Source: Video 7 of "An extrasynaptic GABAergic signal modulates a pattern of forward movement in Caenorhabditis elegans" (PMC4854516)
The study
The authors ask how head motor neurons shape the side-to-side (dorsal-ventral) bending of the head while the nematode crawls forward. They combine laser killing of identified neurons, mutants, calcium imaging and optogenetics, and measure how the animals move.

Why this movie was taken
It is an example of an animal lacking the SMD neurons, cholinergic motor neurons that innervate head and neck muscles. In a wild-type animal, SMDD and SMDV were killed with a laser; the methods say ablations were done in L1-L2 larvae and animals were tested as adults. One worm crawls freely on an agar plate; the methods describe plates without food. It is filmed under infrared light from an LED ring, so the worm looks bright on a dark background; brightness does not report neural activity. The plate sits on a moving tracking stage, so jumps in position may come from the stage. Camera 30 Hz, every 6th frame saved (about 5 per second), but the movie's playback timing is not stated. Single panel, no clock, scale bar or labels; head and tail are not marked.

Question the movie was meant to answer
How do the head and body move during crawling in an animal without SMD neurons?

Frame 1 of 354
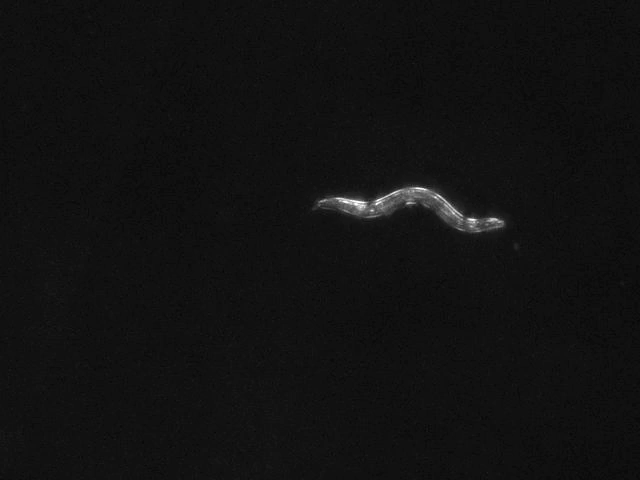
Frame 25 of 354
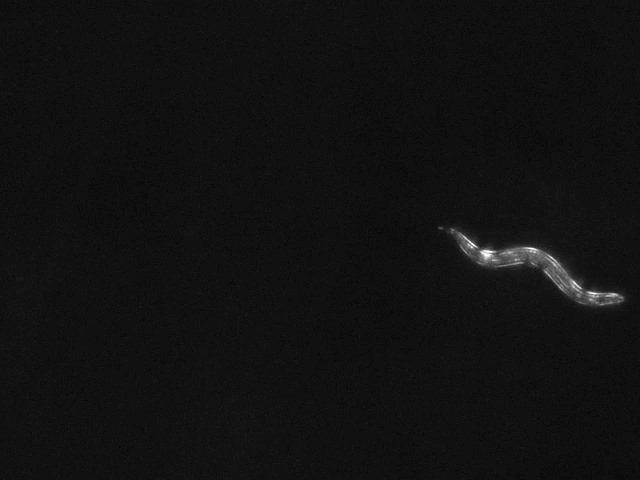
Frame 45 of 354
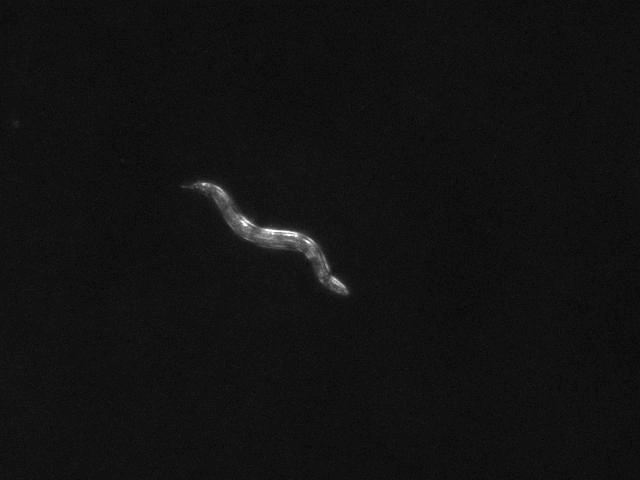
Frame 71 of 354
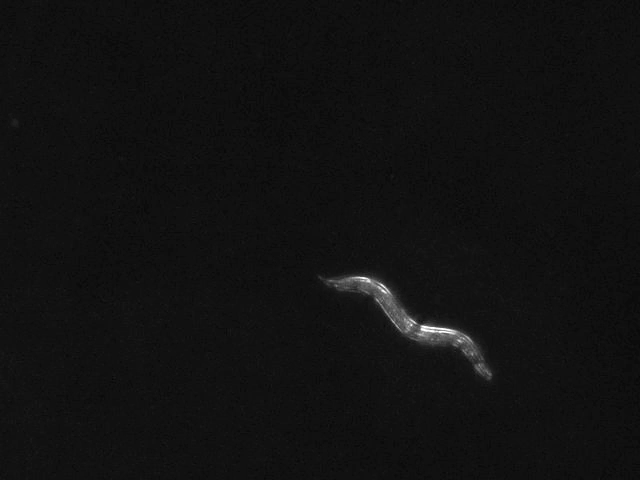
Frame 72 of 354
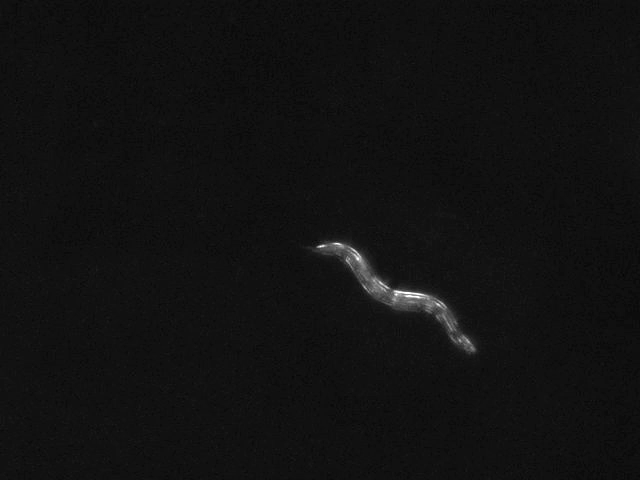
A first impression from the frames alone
The bending deficit after SMD killing is largest in the head and shrinks tailward. The notes' measurements give a head swing of about 79° side to side here and about 116° in the study's wild-type movie. Curvature is about 35% lower in the head, 17% lower at midbody and only slightly lower near the tail. SMD innervates head and neck muscles, so a head deficit is expected. If trunk segments only copied the bend ahead, the deficit should carry to the tail. Its decline suggests that trunk motor circuits restore bend size toward a set amplitude as the wave travels. This is inference from one animal of each kind. Coarser curvature sampling near the tail, or tail muscles that saturate, could give the same pattern.

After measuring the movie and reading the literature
Head-bend loss after SMD killing fades tailward
One worm without its SMD head neurons bends its head about a third less than one normal worm but its tail about as much, and in three of four other altered movies larger head bends were likewise not matched by larger trunk bends.

SMD neurons excite head and neck muscles, so a worm without them should bend its head less. It does, and the paper says so. The question here is what happens to the rest of the body.

Two limits come first. There is one SMD-ablated worm and one wild-type worm, and no movie silences SMD acutely or touches trunk motor neurons, so the cause is untested. And the one available test of a fixed trunk amplitude, bend by bend, mostly failed: in 4 of 5 perturbed worms a deeper neck bend still gives a deeper midbody bend.

I traced the midline in every frame and measured how far curvature swings at each position during forward crawling. The SMD-ablated worm bends 32% less than wild type in the head, 16% less at midbody and 2% less near the tail. The gradient survives changes of smoothing and scaling; trimming the ends weakens it to 0.73-0.91, and scaling by size nearly removes the midbody deficit. My head deficit is larger than the paper's average, and the wild-type movie may show a deep-bending worm. The observation is confirmed for this pair.

The first reader inferred that trunk circuits restore bend size. Other movies support part of this. RME-ablated and unc-25 worms have head bends 26-38% larger than wild type but trunk bends 15-28% smaller from midbody back, with some confidence intervals touching no change. Switching off RME with light in one worm raises head bending by 55% over the later light-off period, with no detectable rise behind a third of the body. The gar-2 mutant disagrees: its head is 25% larger and its midbody and tail 11-13% larger. So 3 of 4 other perturbed movies show a changed head without a matching trunk.

Restoration is a stronger claim and is not shown. In the SMD-ablated worm neck depth does not predict trunk depth, but shallow bends hardly deepen before the tail; mostly deep ones shrink. The shrinking deficit is largely the wild-type head surplus fading towards a level the ablated worm already has. Local oscillators with their own depth, or lossy copying on a base level, explain this without correction.

The paper plots head amplitude only (Fig. 5K), and its Fig. 7B shows some link between head and whole-body bending. The closest published result is Fouad and colleagues: inhibiting neck cholinergic or B-type neurons lowered bending greatly in the neck and less in the tail. What is left as new is the same gradient with SMD alone removed, and its mirror image with RME. Body-wide profiles from the authors' nine ablated and nine mock animals would settle the gradient.

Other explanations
1. Ordinary difference between two animals (35% that it accounts for the trunk part of the gradient). For: one animal of each kind, size difference, slower rhythm, and a wild-type movie with head bends above the paper's mock mean. Against, for the head only: Fig. 5K, n=9 each.
2. SMD acts only where it innervates, and the trunk wave is generated by phase-locked local oscillators (35%). No restoration needed. A version of the best explanation; these movies do not separate them. Against full independence: neck depth is carried to midbody in 4 of 5 worms.
3. Lossy copying: each segment follows the one ahead with loss on a base level (25%). For: the positive neck-to-trunk slopes in 4 of 5 worms, falling tailward in RME-ablated, gar-2 and RME::Arch. Against: no slope in the SMD-ablated worm, and no trunk rise with RME::Arch.
4. Mechanical or muscle ceiling in the trunk (20%). For: large head bends shrink, small ones barely grow. Against: the deepest third in RME-ablated and unc-25 worms still reach 5-6 at 55-70% of the body.
5. Frequency-dependent amplitude (15%). For: the SMD-ablated wave is slower. Against: RME-ablated and RME::Arch ON waves are also slow with larger head bends.
6. Sampling or smoothing artefact (5%). The gradient survives smoothing, trimming and three scalings, weaker after trimming.
Rivals overlap and do not sum to 100%.

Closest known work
Nearest: PMC5780042 (opened in passages), Fouad 2018: inhibiting neck cholinergic neurons or neck B-type neurons gives a large decrease in wave amplitude in the neck and a smaller one in the tail; the ventral cord can generate rhythm by itself. Same: an anterior deficit shrinking tailward. Differs: acute broad inhibition and a time-derivative measure. Left as new: the same gradient in one worm lacking only SMD, a profile along the body, and the opposite-sign case with RME.
PMC6010301 (opened in passages), Yeon 2018: SMDD or SMDV ablation causes circling; no trunk amplitude in the passages read.
PMC12193037 (opened in passages): model in which RIB-SMD mainly drives the first three body units and AVB-B the rest; not the SMD-ablation profile.
PMC8560089 (opened in passages): head amplitude dynamics and a relaxation oscillator; posterior regions described as following their anterior neighbours.
PMC3391229 and PMC7930337: abstracts only.

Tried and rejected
- My earlier wording that memory of head depth is lost within a third of the body is withdrawn: neck depth reaches midbody in 4 of 5 perturbed worms.
- Slopes depend on where tracking starts. From 15% of the body: SMD-ablated 0.35+/-0.12 at 35%, 0.17+/-0.17 at 50%, 0.01 at 65%; RME-ablated 0.62+/-0.22 at 50%. From the head: SMD-ablated -0.30+/-0.12 at 55% and -0.30+/-0.09 at 70%; gar-2 near zero; unc-25 about 1.2. Negative slopes are not interpreted.
- Wild type (Video 1) has too few bends (9-13) for a slope test; slopes change sign between positions. unc-25 has only 8-9.
- First pass on Video 8 had head and tail swapped after a coil; corrected, coiled frames dropped.
- First threshold failed on uneven background; replaced by background subtraction.

